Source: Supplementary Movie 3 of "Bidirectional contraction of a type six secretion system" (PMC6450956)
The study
The authors use live fluorescence imaging and electron cryotomography to study how the T6SS-1 of enteroaggregative E. coli (EAEC, strain 17-2) behaves. This phage tail-like machine has an inner tube inside a contractile sheath; its proximal end sits on a baseplate at the cell envelope, and new subunits are added at the distal end.

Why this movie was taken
It shows example sheaths in EAEC spheroplasts, to compare with intact cells. The sheath protein TssB1 is tagged with sfGFP (shown in grey), so signal reports sheath, plus diffuse cytoplasmic TssB1-sfGFP. Spinning disk confocal, 100x objective; the paper gives one frame every 3 s for this type of imaging. A clock (apparently min:s) is printed, 00:00 on the first frame and 08:27 on the last. The movie seems to join several clips, so the clock may restart. A printed word gives the authors' class for each clip, and a blue arrowhead marks a position. Scale bar 1 µm.

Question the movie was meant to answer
How do individual sheaths assemble and then change in length and position in spheroplasts?

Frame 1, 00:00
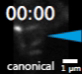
This spheroplast, an EAEC cell with its wall stripped so that it rounds up and gives sheaths more room, carries several T6SS-1 structures at once. In each machine, a membrane complex and baseplate anchor at the envelope, and TssB/TssC subunits polymerise around the inner Hcp tube, adding at the distal end so that the sheath grows into the cytoplasm. In T6SSs generally, contraction within milliseconds to seconds drives the tube and its spike outward, and the ATPase ClpV then recycles the shortened sheath. Because TssB1-sfGFP marks both sheath and free subunits, the movie can follow growth, shortening and movement, but not the baseplate or effector delivery.

At the start, TssB1 is already partly polymerised: several faint rods, roughly 0.7–0.9 µm long, stand out from weak diffuse signal. One much brighter, compact focus may be a contracted sheath, a cluster or a sheath seen nearly end-on; a single frame cannot separate these. No distinct sheath is visible at the arrowhead tip, so that site is probably where the authors' "canonical" event will appear. The test is whether a sheath there stays anchored while it extends, and whether it then shortens toward its baseplate, as firing would predict, or comes loose.

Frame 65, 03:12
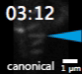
A new sheath assembles at the marked site and stays extended. TssB1 first gathers as a faint spot beside the arrowhead by 01:03, reaches about 0.7 µm at 01:36 and about 1 µm at 02:09. The end nearest the arrowhead stays put while the other advances into the cell, as expected for a baseplate-anchored sheath adding subunits distally. That is roughly 10–12 nm/s, or about three sheath rings per second if each adds the known rise of nearly 4 nm.

Growth stops at about 02:20, and the sheath still measures about 1.1 µm at 03:12. In *E. coli*, TagA reaches the distal end of a fully extended sheath and stabilises it (PMC6745524); whether that happens here is unknown, since the envelope is unlabelled. Subunit depletion is another possibility.

The neighbouring rods keep their length, so extended sheaths can wait minutes without firing. The bright focus loses about half its TssB1 signal by 02:30 and then levels off, whereas the neighbouring rods lose only about 10–20%. Bleaching can therefore explain only part of the loss; ClpV disassembly or movement out of focus probably adds the rest.

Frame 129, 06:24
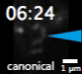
The marked sheath contracts, as expected if it fires. It holds its full length of about 1.1 µm for nearly three minutes after growth stopped, then between 05:12 and 05:15 becomes a brighter rod of about 0.7 µm. The end nearest the arrowhead stays put and the distal end is drawn in, so the sheath shortens toward its presumed baseplate. The change takes no more than 3 s and TssB1 signal at the site does not drop, so the same subunits have packed more tightly; a sheath losing subunits from its tip would shorten gradually and dim. Tube ejection itself is unlabelled.

The contracted sheath tilts over the neighbouring rod from 05:33. At 06:00 a somewhat dimmer rod, probably the same sheath, swings upright across its original axis beside the arrowhead and stays there to 06:24, so it may be pivoting on its base or partly released. ClpV disassembly, loss of focus or the end of its overlap with the neighbour could explain the dimming.

The sheath next to the bright focus also shortens, between 05:54 and 05:57, to roughly half its length and brightens, a second contraction. The two sheaths on the other side of the marked one remain extended, so firing is not synchronised across the spheroplast.

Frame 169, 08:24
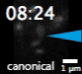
Two more sheaths contract, one after the other, which strengthens the case that each T6SS fires independently. The sheath farthest from the bright focus goes first: between 06:42 and 06:45 it shortens from about 0.9 to 0.5 µm and brightens about 1.6-fold, as expected when the same TssB1 is packed more tightly. It contracts toward the end away from the arrowhead, but by 06:51 the whole rod has slid about 0.4 µm the other way along its old axis, where it stays. It has probably come off its anchor; in *V. cholerae*, contracted sheaths often leave their envelope attachment within seconds (PMC5797969). Its neighbour stays extended until 08:12, then at 08:15 is a shorter, brighter rod at the end away from the arrowhead. That would be its baseplate end if the contraction is canonical, but its growth was not seen.

The previously contracted sheath near the bright focus turns and drifts toward the marked site, where the two signals blur together by 08:24. ClpV disassembly or defocus could explain this. The rod beside the arrowhead stayed dimmer than freshly contracted sheaths, so its identity as the marked sheath is uncertain. The bright focus also wanders by about half a micrometre, suggesting it is not firmly anchored.

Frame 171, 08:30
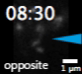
No new sheath assembles or contracts in these six seconds. The sheaths that contracted earlier stay compact, at about half a micrometre. The one farthest from the bright focus turns by only about 10–15°, well within the range over which it has rocked back and forth since 06:51, and its neighbour shows no lasting turn. Contracted sheaths therefore keep jittering in place without shortening further, as expected for rods that are only loosely held, though a baseplate pivot, movement of the spheroplast or a change in focus could contribute.

The TssB1 pattern carries over from 08:27, so this is still the same spheroplast, even though the printed class has changed to "opposite" and the arrowhead has moved. No distinct sheath lies at the new tip, so the label may belong to a following clip rather than to an event here. "Opposite" probably means contraction toward the distal end, away from the baseplate. That would require the distal end to be held, perhaps by TagA, while the baseplate end lets go. The test is to identify the growing end, then see which end moves on contraction.

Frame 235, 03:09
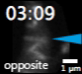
A new sheath assembles across this spheroplast from the side away from the arrowhead. TssB1 first gathers there at about 00:36–00:42 and is a segment of about 0.5 µm at 01:00. That end then stays put while the other advances toward the arrowhead, giving about 1.1 µm at 01:33. The fixed end is therefore the presumed baseplate, and the arrowhead lies beside the distal end. Growth runs at a steady 14 nm/s or so until the tip reaches the edge of the diffuse TssB1 signal just before 02:00, then stops at about 1.4–1.5 µm and holds through 03:09. A steady rate that ends at the edge suggests the opposite envelope stops it, perhaps through TagA. Subunit shortage, which should slow growth gradually, seems less likely, since soluble signal remains and another short rod, probably a new sheath, appears beside the bright focus after 02:36.

The two sheaths forming a V stay extended. The reset clock and different TssB1 pattern show a new spheroplast. Contraction toward the arrowhead would now mean baseplate release.

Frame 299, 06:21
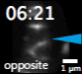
The marked sheath contracts in the "opposite" direction. Between 03:30 and 03:33, about a minute and a half after it stopped growing, TssB1 retracts from the presumed baseplate side, and the sheath becomes a brighter rod of about 0.8 µm at the arrowhead. The distal end, where growth finished, stays put. This fits a distal end held at the envelope, possibly by TagA, while the base gives way. A faint focus persists at the old base without growing through 06:21, so the sheath may have broken just above the baseplate, leaving a stub; a stalled new assembly would look similar. Tube delivery by this firing is doubtful but untested.

The contracted rod tilts by 04:12 and by 05:00 seems to merge with the nearby arm of the V. Between 05:30 and 05:33 the other arm contracts toward the vertex, which brightens; its polarity is unknown. A short dim streak remains near its far end, either a piece left behind or a separate sheath that the arm had hidden.

Beside the bright focus, the new sheath reaches about 1.3 µm by 04:12, growing toward the arrowhead side. The signal there brightens in two steps, at 04:42 and 05:00, into one compact, much brighter body, so the sheath has probably contracted, though the focus merging with it adds signal.

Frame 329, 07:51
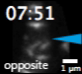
The contracted "opposite" sheath appears to be a separate, mobile rod. It splits visually from the nearby arm of the V from 06:36 and lies beside it by 07:36, so the earlier merging was probably overlap rather than fusion. It is still about 0.7 µm long more than four minutes after contracting, longer than the 2–3 minutes in which *Francisella* disassembles contracted sheaths (PMC5481754). Recycling therefore seems slow here, perhaps because ClpV access or energy is limited. The arm beside it stays extended at roughly 0.9 µm.

Another sheath, beyond the V from the arrowhead, becomes clearer from the dim streak at the far end of the contracted arm and reaches about 1 µm by 07:06; growth or movement into focus could explain this. Between 07:27 and 07:30 it becomes a shorter rod of about 0.8 µm, about one and a half times as bright. A change this abrupt is another contraction rather than gradual drift into focus; its polarity is unknown.

The faint focus at the old base of the marked sheath persists without growing, which fits a left-behind stub but does not exclude a stalled assembly.

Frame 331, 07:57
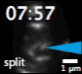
No sheath clearly assembles, contracts or breaks in these six seconds. The contracted "opposite" rod persists beside the still-extended arm of the V, and the faint focus at its old base dims only within frame-to-frame variation.

The sheath beyond the V looks slightly longer, about 0.9–1 µm, but it stays as bright as it became when it contracted at 07:30. Contraction is effectively irreversible without ClpV disassembly, so this is not re-extension; tilting of a loosely held rod, or signal that the printed label had partly covered, more likely explains the added length.

The TssB1 pattern carries over, so this is still the second spheroplast. The "split" label and moved arrowhead apparently introduce the next clip, and the contracted rod beside the tip need not be the intended event. "Split" probably means a sheath held at both baseplate and distal end breaks between them when it contracts. That predicts a gap opening mid-sheath, with two shorter, brighter pieces retracting toward opposite ends.

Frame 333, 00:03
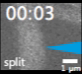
This spheroplast holds its visible TssB1 as a diffuse cytoplasmic pool, with no sheath yet resolved. The reset clock and new pattern show a third spheroplast, confirming that the rod beside the arrowhead at 07:57 was not the "split" event. TssB1 fills a soft-edged body about 1.6–1.8 µm wide, wider than a typical 1 µm *E. coli* rod, as expected after loss of the wall, and a neighbouring cell also has diffuse signal. The graininess changes between 00:00 and 00:03 without any spot or rod persisting, so it is noise rather than assembly. Brightness cannot be compared with the last clip, because the display scaling differs.

Free sheath subunits therefore seem available, and the missing step is probably initiation on a baseplate, although sheaths outside the focal plane would be missed. The arrowhead touches the cell's edge, where one end of a sheath could be held. A sheath spanning this width, anchored at both ends, would set up the predicted mid-sheath break.

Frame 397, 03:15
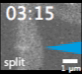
This spheroplast has now started a sheath, on the side of the cell opposite the arrowhead. TssB1 stays diffuse through 02:12, and a faint excess appears at that edge at about 02:36–02:42. By 03:15 a short segment of roughly 0.6–0.8 µm reaches inward from the edge, level with the arrowhead. The long wait with soluble TssB1 present supports initiation, probably formation of a primed membrane complex and baseplate, as the limiting step rather than subunit supply, though a sheath moving into focus could also appear this way.

From 02:48 the inner end advances at roughly 10 nm/s while the outer end stays at the edge, close to the speed of the canonical sheath. The fixed outer end is therefore probably the baseplate, although the segment is still barely longer than its blur. The cell is about 1.8 µm wide here, so continued growth at that pace would bring the tip to the arrowhead side in somewhat under two minutes. Attachment there would set up the two-ended hold that a split requires.

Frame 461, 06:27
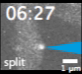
The sheath spans the spheroplast, pauses, then breaks. After 03:15 its outer end stays at the far edge while the tip advances toward the arrowhead at roughly 10–13 nm/s, confirming growth direction and marking the outer end as the presumed baseplate. By about 04:36 TssB1 reaches across the cell, about 1.8 µm, and growth stops with soluble signal still present. It then holds for about a minute, probably gripped at both ends, with TagA a candidate at the distal one.

Between 05:33 and 05:39 a gap of about 0.8 µm opens between two pieces on the original axis. The distal piece is about 0.7 µm long and at least three times as bright as the extended sheath, so it has contracted toward the distal envelope, against which it settles by 05:51. The baseplate piece is short, about 0.4 µm, stays at the base and is brighter than the extended sheath was there, by up to about 1.7 times around 06:00–06:12, so it has probably contracted too. This supports the prediction of two brighter pieces, though the basal one is near the resolution limit; it dims but is still present at 06:27. Contraction pulling against two anchors probably snapped the sheath nearer its baseplate, making this resemble the "opposite" event with its persistent basal focus.

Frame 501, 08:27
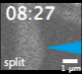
The spheroplast now clears both halves of the broken sheath and returns TssB1 to a diffuse pool. The contracted distal piece is still compact and bright beside the arrowhead at 06:27, turns along the cell edge at about 06:33, then dims steadily from 06:36 to about half its brightness by 06:54. It is only a trace at 07:03 and indistinguishable from the pool by 07:15. Steady fading at one site fits ClpV disassembly better than drift, although tilting out of focus remains possible. The piece thus waited about a minute after contracting and then took roughly half a minute to clear, so the slow recycling I inferred from the "opposite" rod is not general to spheroplasts. If ClpV did this, a contracted fragment needs no baseplate connection to be recycled.

The basal piece fades over the same period and is only a trace at 06:48. In *V. cholerae*, extended sheaths are stable even with ClpV present (PMC5797969), so this loss also favours a contracted basal piece over an extended stub, but it was too faint to be sure.

No new sheath appears by 08:27 despite soluble TssB1, again consistent with initiation being limiting. Any released subunits cause no visible rise in the pool, perhaps through dilution and bleaching.

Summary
In EAEC T6SS-1, TssB/TssC sheath subunits polymerise from an envelope-anchored baseplate. Firing contracts the sheath, and in related systems ClpV then recycles it. Three spheroplasts show different endings. In the first, the marked sheath appears by 01:03, extends from a fixed end to about 1.1 µm by about 02:20, waits nearly three minutes, then contracts toward that presumed baseplate between 05:12 and 05:15. In the second, a sheath grows across the cell to 1.4–1.5 µm by about 02:00, then contracts toward its distal end between 03:30 and 03:33, leaving a faint basal focus. In the third, TssB1 stays diffuse for about two and a half minutes. A sheath then grows to span the cell by about 04:36 and breaks into two pieces between 05:33 and 05:39; both have faded into the pool by about 07:15. Other sheaths contract at different times, so firing is not synchronised across a cell. Several contracted sheaths tilt, slide or drift, suggesting loose attachment.

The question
The movie answers this partly. Sheaths grow from one fixed end at a fairly steady 10–14 nm/s, stop, and then shorten abruptly, within about 3–6 s, in one of three ways: toward the presumed baseplate (canonical), toward the distal end (opposite), or with a break between the ends (split). The canonical and opposite sheaths become brighter rods little more than half as long. Growth direction identifies the presumed baseplate in each case, and the change in length and position is clear. In the split, the distal piece clearly contracted; the basal piece was also brighter than the extended sheath, so it probably contracted, but it was faint and near the resolution limit. The envelope, baseplate, TagA and tube are unlabelled, so anchoring and delivery are inferred. Three selected examples cannot give frequencies or a comparison with intact cells.

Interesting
First, the opposite and split events may be one process: contraction against two holds breaks the sheath at a variable weak point, sometimes just above the baseplate. The persistent basal focus and the short, brighter basal piece support this, with moderate confidence. TagA is reported to be needed for contraction toward the distal end in *E. coli* (PMC6745524), which fits a held distal end. Labelling the baseplate (TssK) alongside TssB1 would show whether it stays behind with the basal piece.

Second, clearance varies. The opposite rod lasted more than four minutes, and contracted sheaths in the first spheroplast were still there after more than a minute and a half, whereas the split pieces vanished within about 100 s. ClpV access or energy may differ between spheroplasts; defocus could mimic loss. Confidence is moderate. Z-stacks with labelled ClpV and an ATP sensor would help.

Third, the two cell-spanning sheaths contracted about 60 s (split) and 95 s (opposite) after growth ended, whereas the canonical one waited about 175 s. Contact or strain at the far envelope might promote firing. Confidence is low with three sheaths, and TagA is otherwise credited with keeping sheaths extended (PMC7896307). Many dwell times, with a membrane dye and with and without TagA, would test it.

